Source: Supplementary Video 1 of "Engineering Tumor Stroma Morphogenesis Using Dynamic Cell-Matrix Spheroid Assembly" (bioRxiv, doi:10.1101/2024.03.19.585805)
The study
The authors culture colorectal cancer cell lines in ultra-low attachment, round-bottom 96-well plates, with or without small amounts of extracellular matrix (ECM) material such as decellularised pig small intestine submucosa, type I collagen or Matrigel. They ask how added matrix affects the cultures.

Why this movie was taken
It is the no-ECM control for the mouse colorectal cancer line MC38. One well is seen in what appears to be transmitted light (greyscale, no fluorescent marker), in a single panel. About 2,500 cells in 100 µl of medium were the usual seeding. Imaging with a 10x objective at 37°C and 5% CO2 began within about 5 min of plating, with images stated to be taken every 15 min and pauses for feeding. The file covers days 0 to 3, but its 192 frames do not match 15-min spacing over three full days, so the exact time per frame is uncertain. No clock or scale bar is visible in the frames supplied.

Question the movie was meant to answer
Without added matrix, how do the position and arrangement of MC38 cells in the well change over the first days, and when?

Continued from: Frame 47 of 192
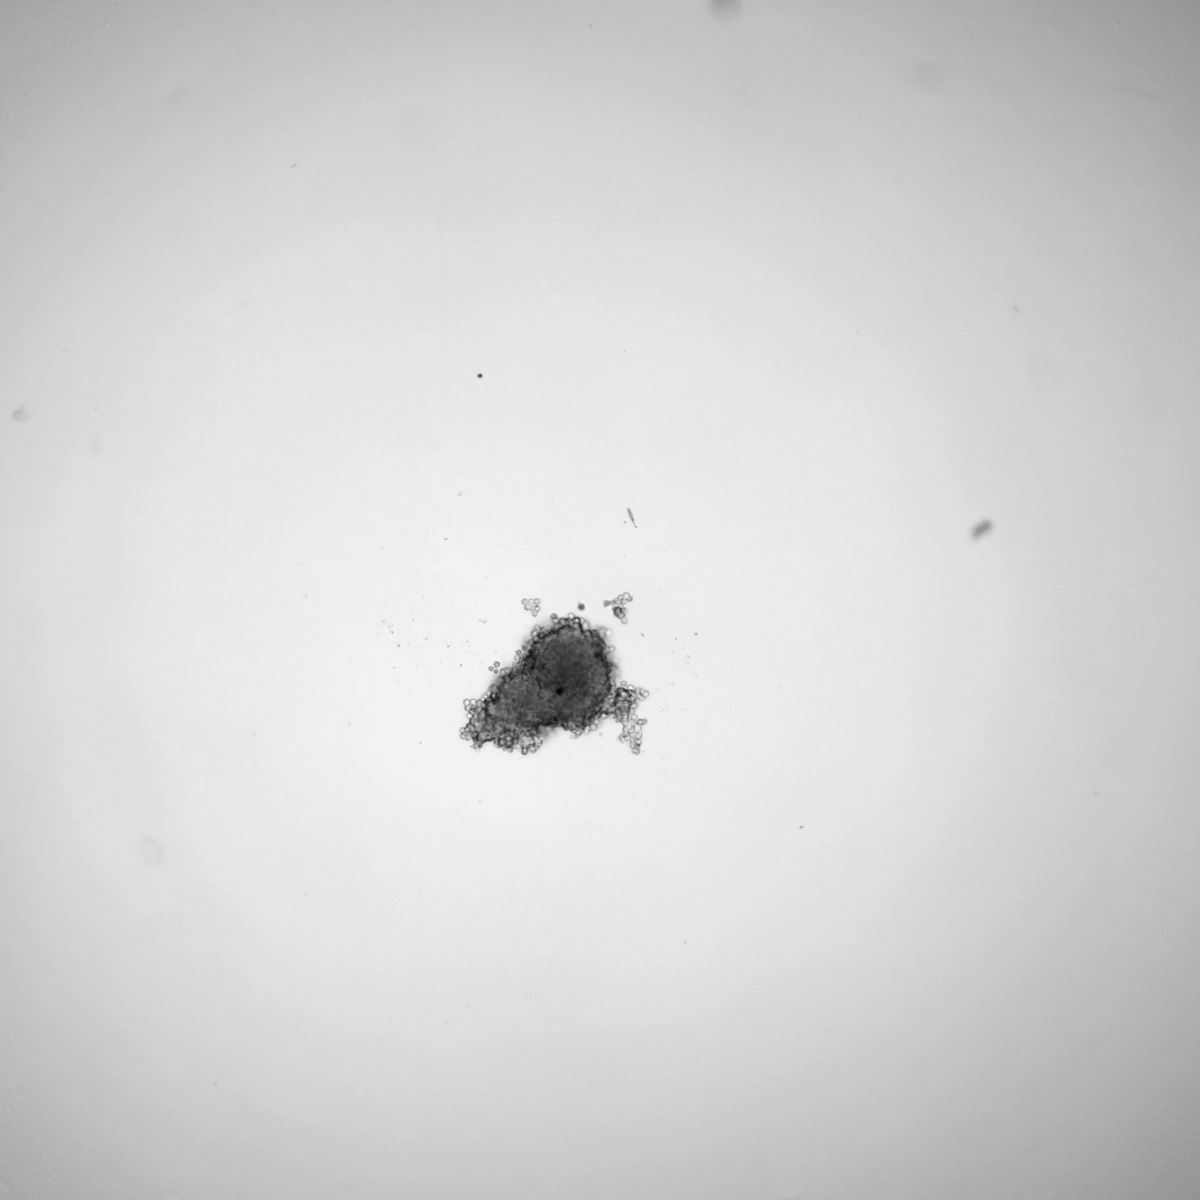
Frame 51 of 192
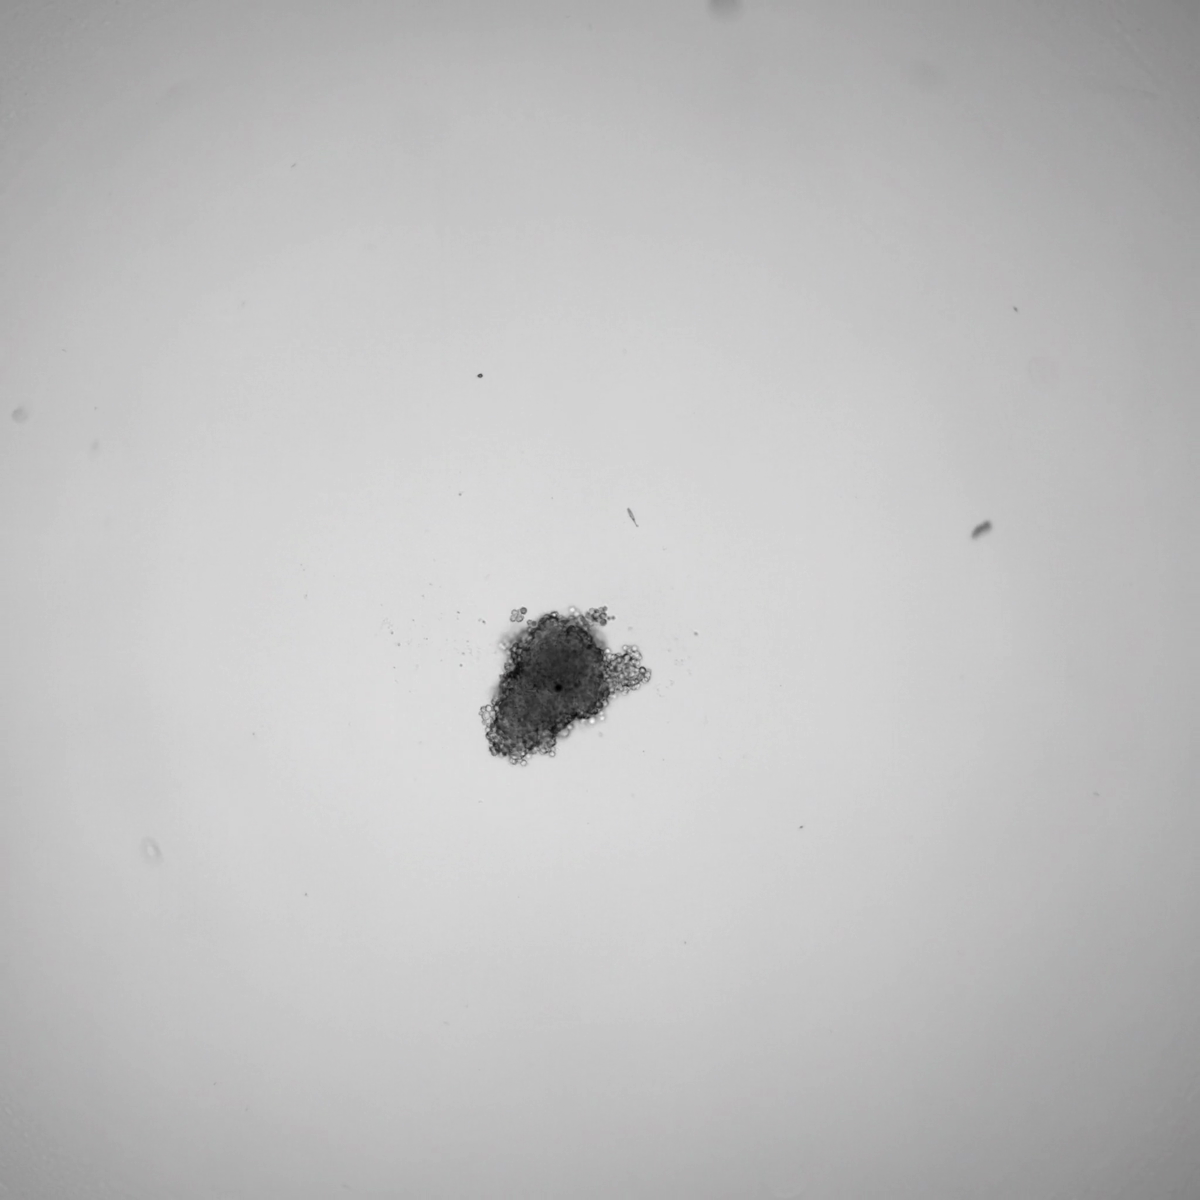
The MC38 cells at the margin are now being gathered in, so the earlier idea that they have too few contacts to be recruited looks too pessimistic. The lacy cluster on the flank swings up and shortens through frame 49, then thickens by frame 50 into a stubby lobe seated on the main body, its cells packed side by side with few gaps. The tail becomes darker and blunter and takes in many of its loose cells. Strengthening adhesion with actomyosin contraction probably drives both changes.

Tail and flank cluster swing the same way around the core, so part of this movement is the whole aggregate turning. That fits a body that holds together but is barely anchored to the non-adhesive well, though uneven pulling or fluid movement could supply the turn.

The two detached clusters also tighten as they approach the upper edge, suggesting that small groups can compact without help from the mass. Gravity probably brings them closer, but neither has clearly fused.

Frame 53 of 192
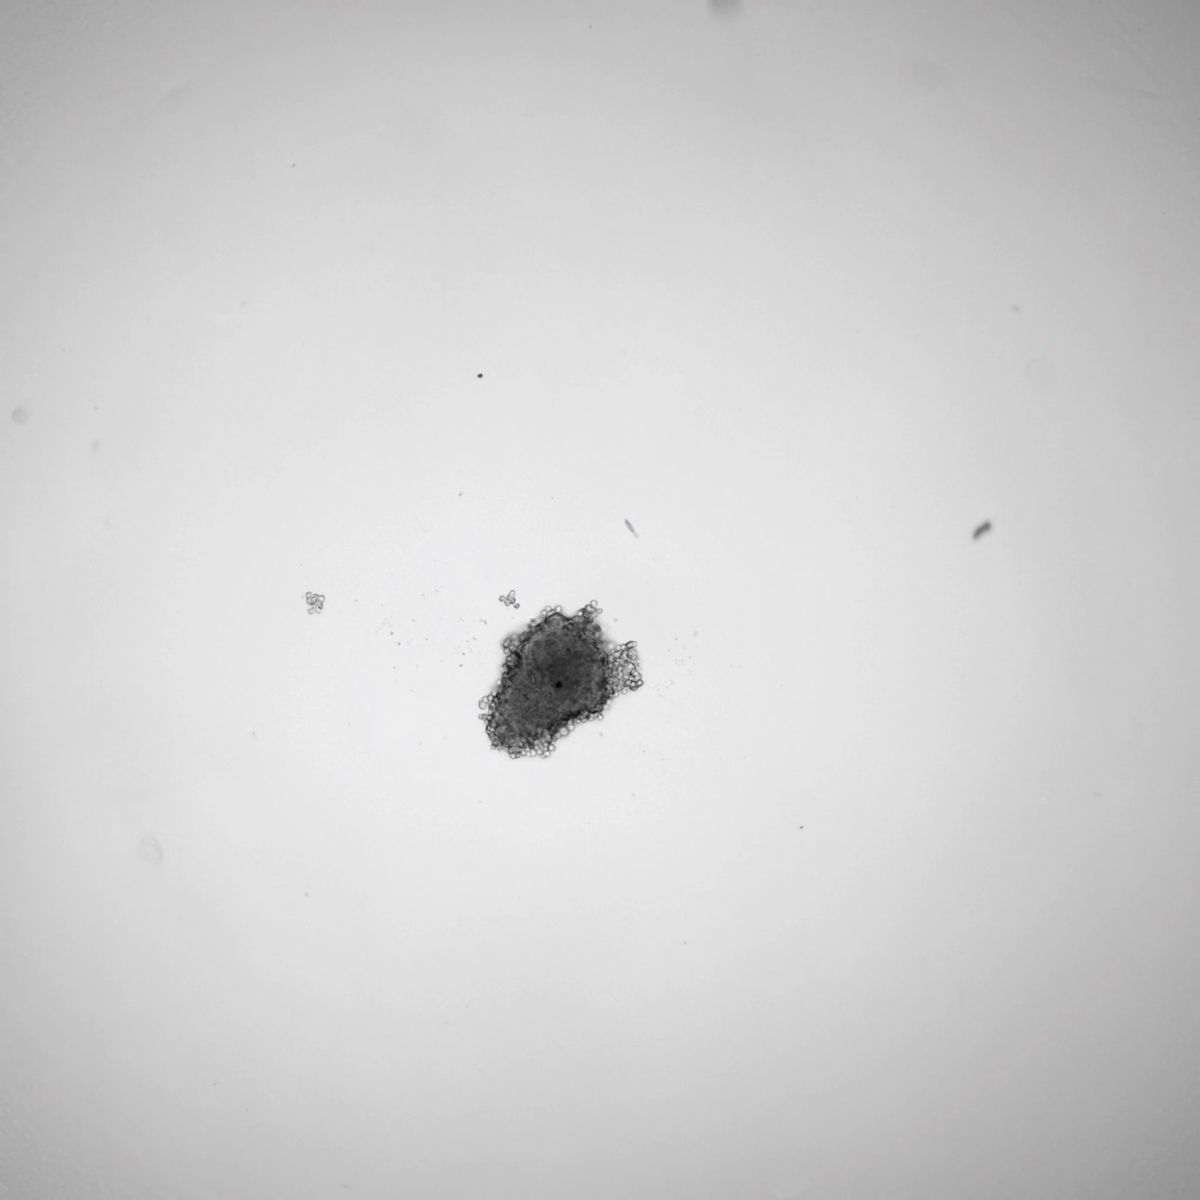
The MC38 aggregate is still recruiting cells at its edge, but each small cluster fares differently. By frame 52 the cluster beside the upper flank has met the main body and sits there as a short knob of round cells, still attached at frame 53. These cells now have neighbours to grip, though their outlines remain separate, so the junctions are probably young. The other cluster has instead moved slightly away and opened from a tight clump into a looser group. This corrects my earlier picture of both clusters tightening and closing in: compaction in so few cells is reversible, and gravity alone does not explain the path.

A third cluster appears far out at frame 53, too suddenly for crawling; it probably slid or dropped from higher in the well.

The flank lobe shortens and broadens against the core, and the notch between upper body and tail becomes shallower, consistent with continued slow actomyosin-driven rounding.

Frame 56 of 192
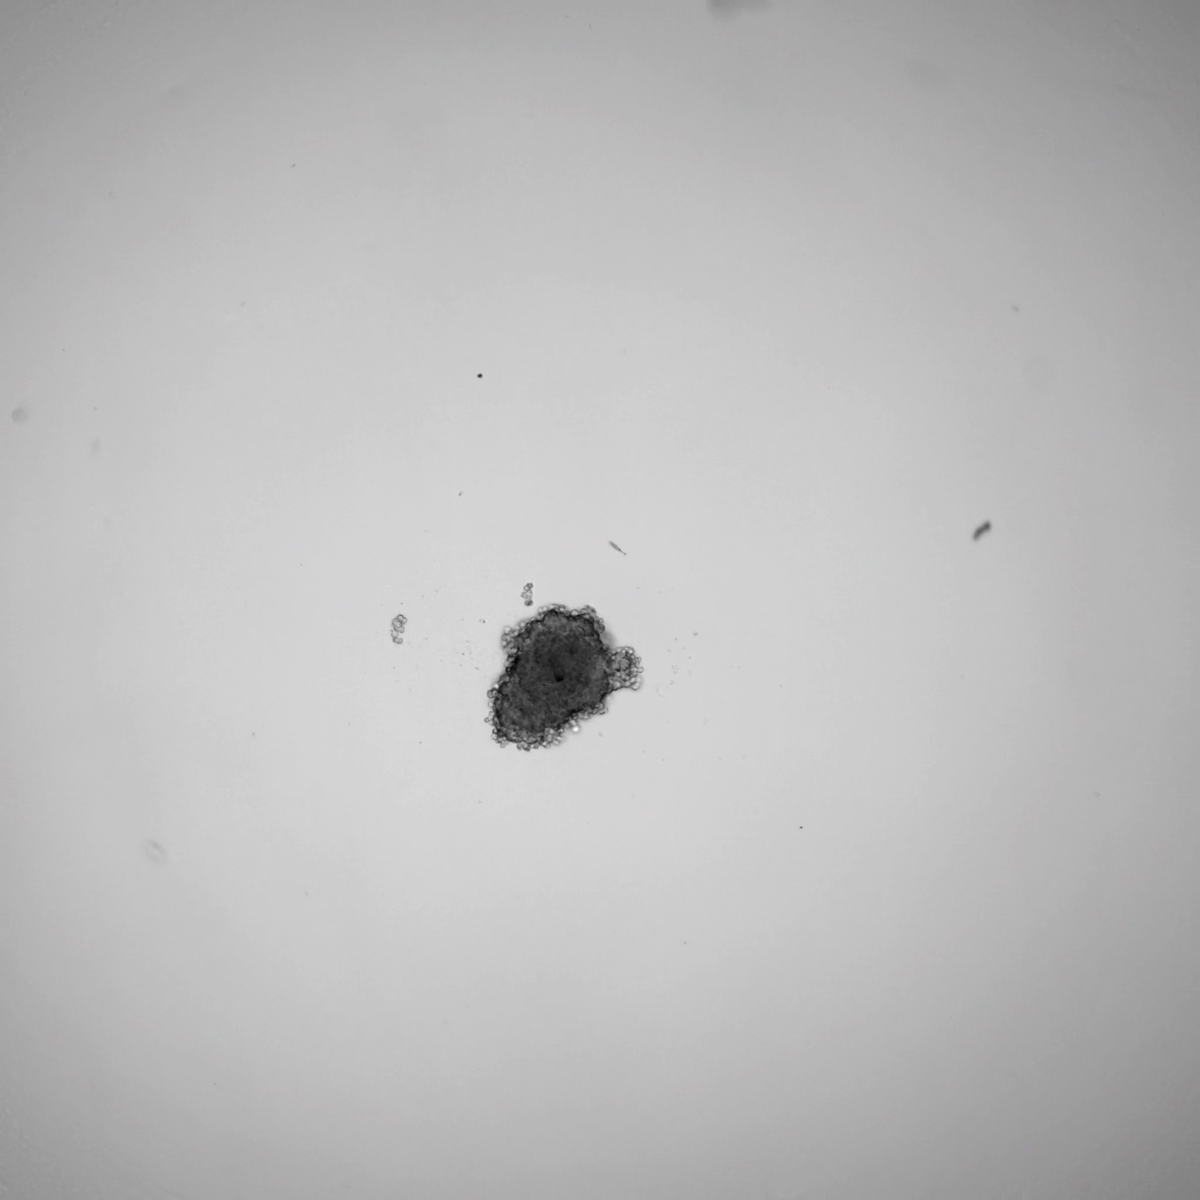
The MC38 aggregate is turning a recent attachment into a shared edge. The knob of round cells that docked on the upper flank by frame 52 still juts out at frame 54, then sinks down and is nearly level with the outline by frame 56. Once cells have neighbours to grip, growing junctions and cortical actomyosin tension probably pull them flat, since this lowers the exposed surface. The tail also draws in slightly, and the flank lobe rounds up, but its cells keep separate outlines, so it is cohering locally while still joined to the core as a distinct knob.

Free clusters remain outside this process. The far one barely moves until frame 55, then travels several cell diameters inward by frame 56, too abruptly for a steady pull and more like slipping down the wall or being carried by fluid. Both free clusters change from clumps to short chains, so their cells hold together but rearrange easily. The nearer one still shows a narrow gap from the mass.

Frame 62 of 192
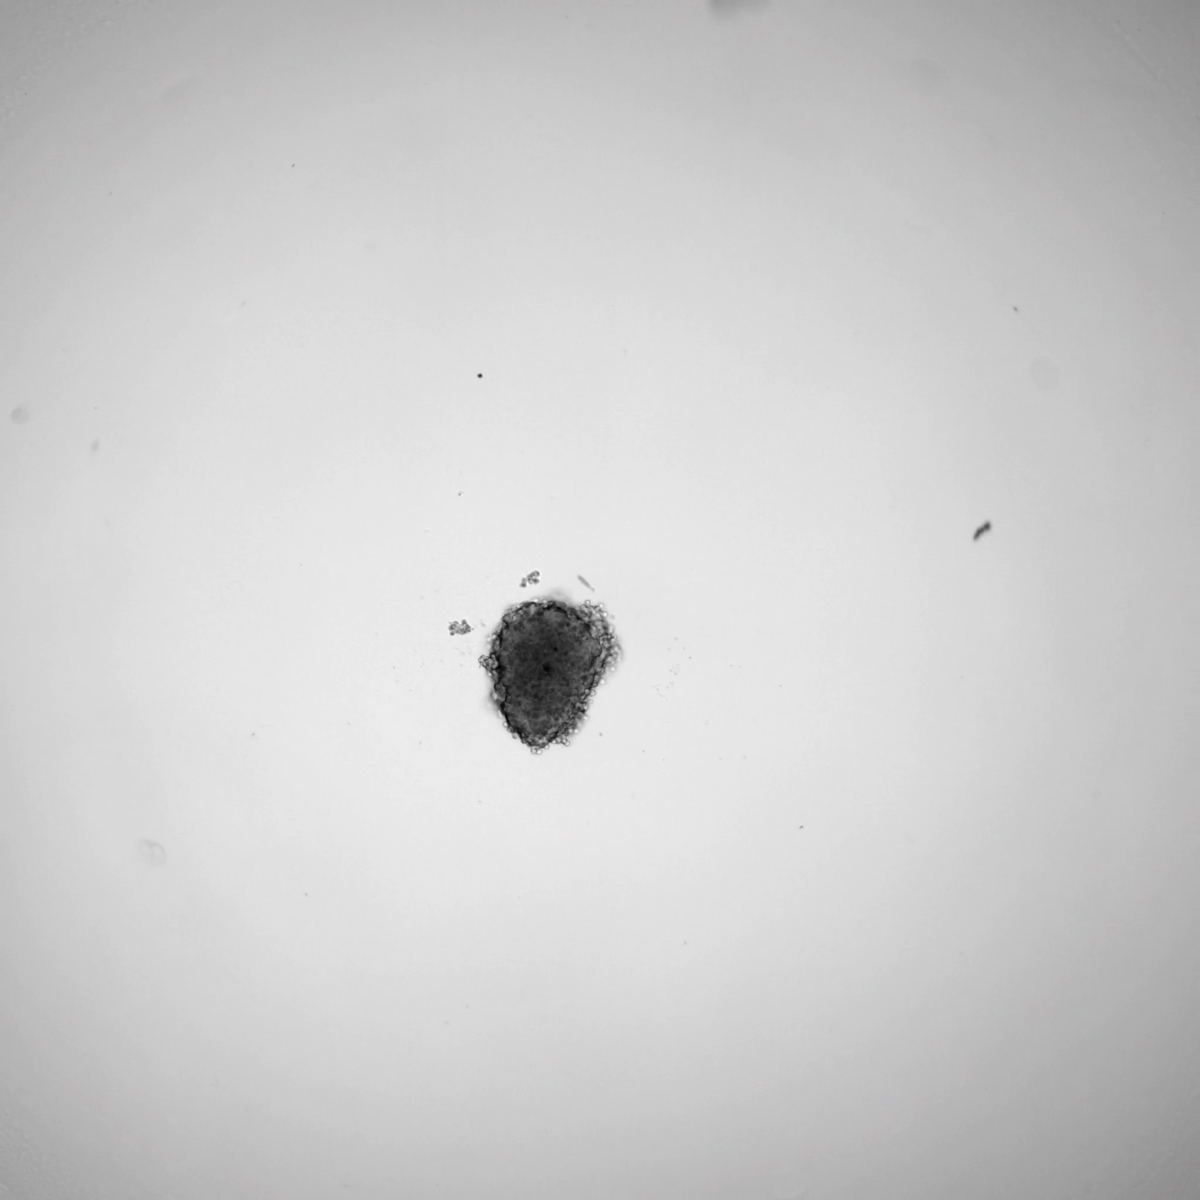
The MC38 aggregate is absorbing its last large side lobe, turning a two-part body into a single egg shape. The flank lobe still juts out as a knob at frame 58, swings upward and broadens through frames 59–61, and by frame 62 lies almost flush as a looser rim of round cells. The tail swings the same way, so the whole body is turning, but turning alone would not flatten the lobe unless it also tipped out of view. More likely, spreading junctions and actomyosin tension are pulling it onto the core, as with the earlier knob. A separate, smaller bulge on the opposite flank was already there at frame 56, while the docked knob was still on the other side; it is carried round with the body and still projects at frame 62.

The far free cluster rounds from a chain into a tight clump while covering most of its gap to the mass. A cell-free sliver also drifts inward, favouring passive transport. The nearer cluster almost touches at frame 59, then stands apart again, so proximity still does not ensure adhesion.

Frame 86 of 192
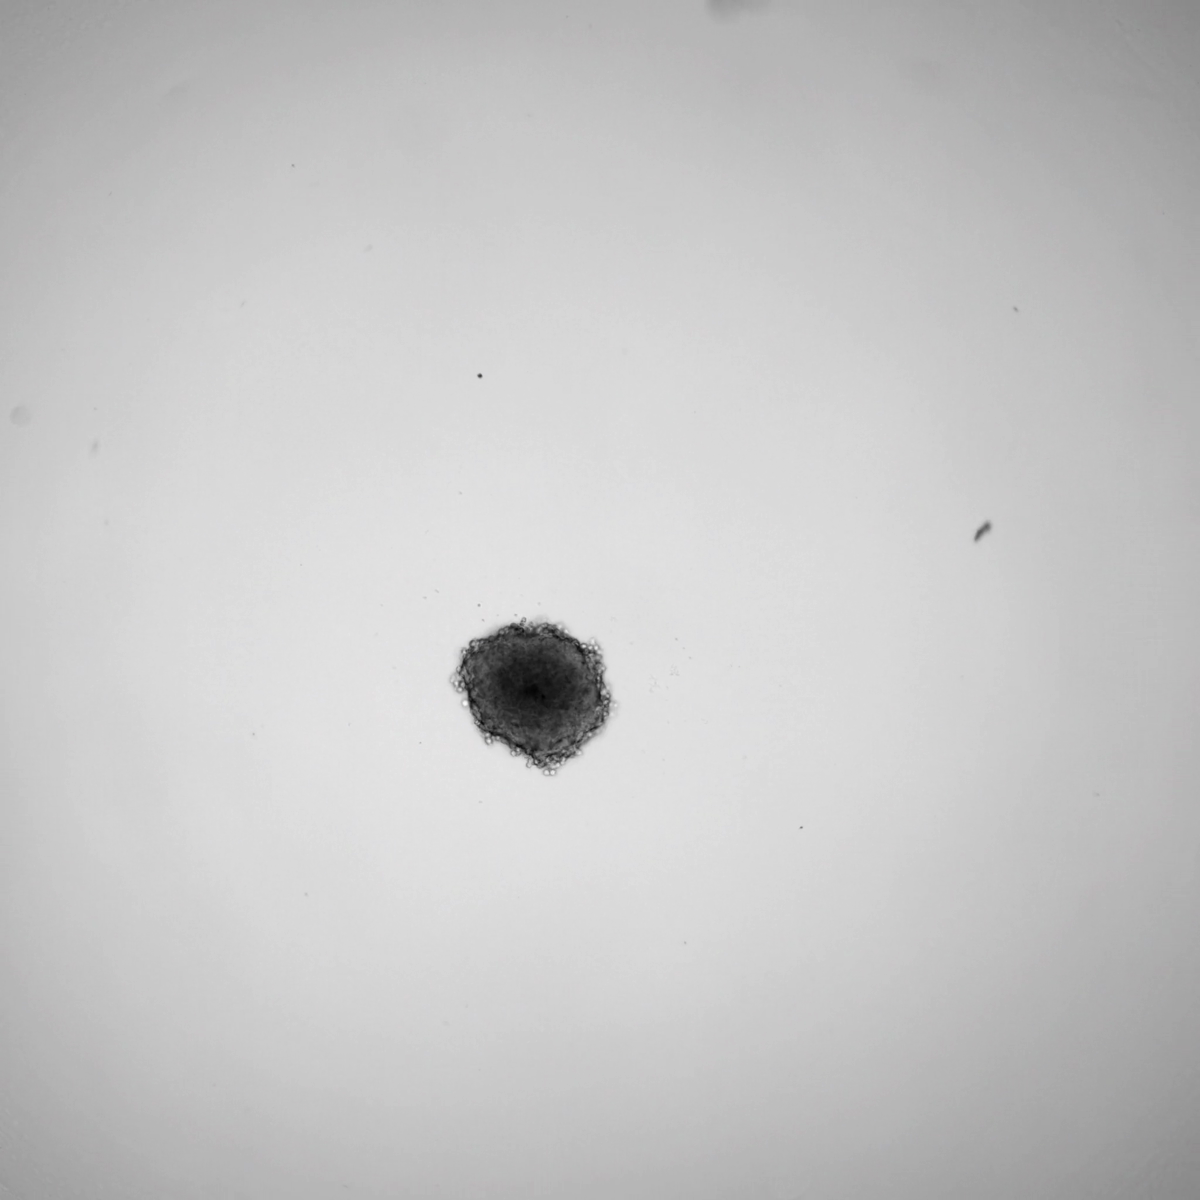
The MC38 aggregate is becoming a rounder, cohesive spheroid that now gains area, though its surface is still rough. The ratio of its long to short axis falls from about 1.24 to 1.15, as the tapered tail broadens into the body while turning through roughly a quarter circle. The flank lobe was less settled than I judged at frame 62: what is probably the same lobe juts out again from frame 63, clearly by frame 66, then swings down with the turning body and shrinks to a low bulge by frame 86. Earlier it had swung upward, so the reversal suits an unanchored body being rolled or drifting more than steady self-driven rotation.

Rounding probably reflects actomyosin tension and cell rearrangement. The outline enlarges by about an eighth and the centre darkens, consistent with a thicker body enlarged by recruitment and perhaps division, although tipping could contribute.

The two free clusters merge by about frame 70. The merged group is still clear of the body at frame 83; by frame 84 the body has shifted toward it and a clump sits on the rim nearby, mostly flattened by frame 86, so it has very probably docked. A smaller group that appeared by frame 64 reached the tapered end by about frame 83. Loose round cells along the rim show that surface compaction remains incomplete.

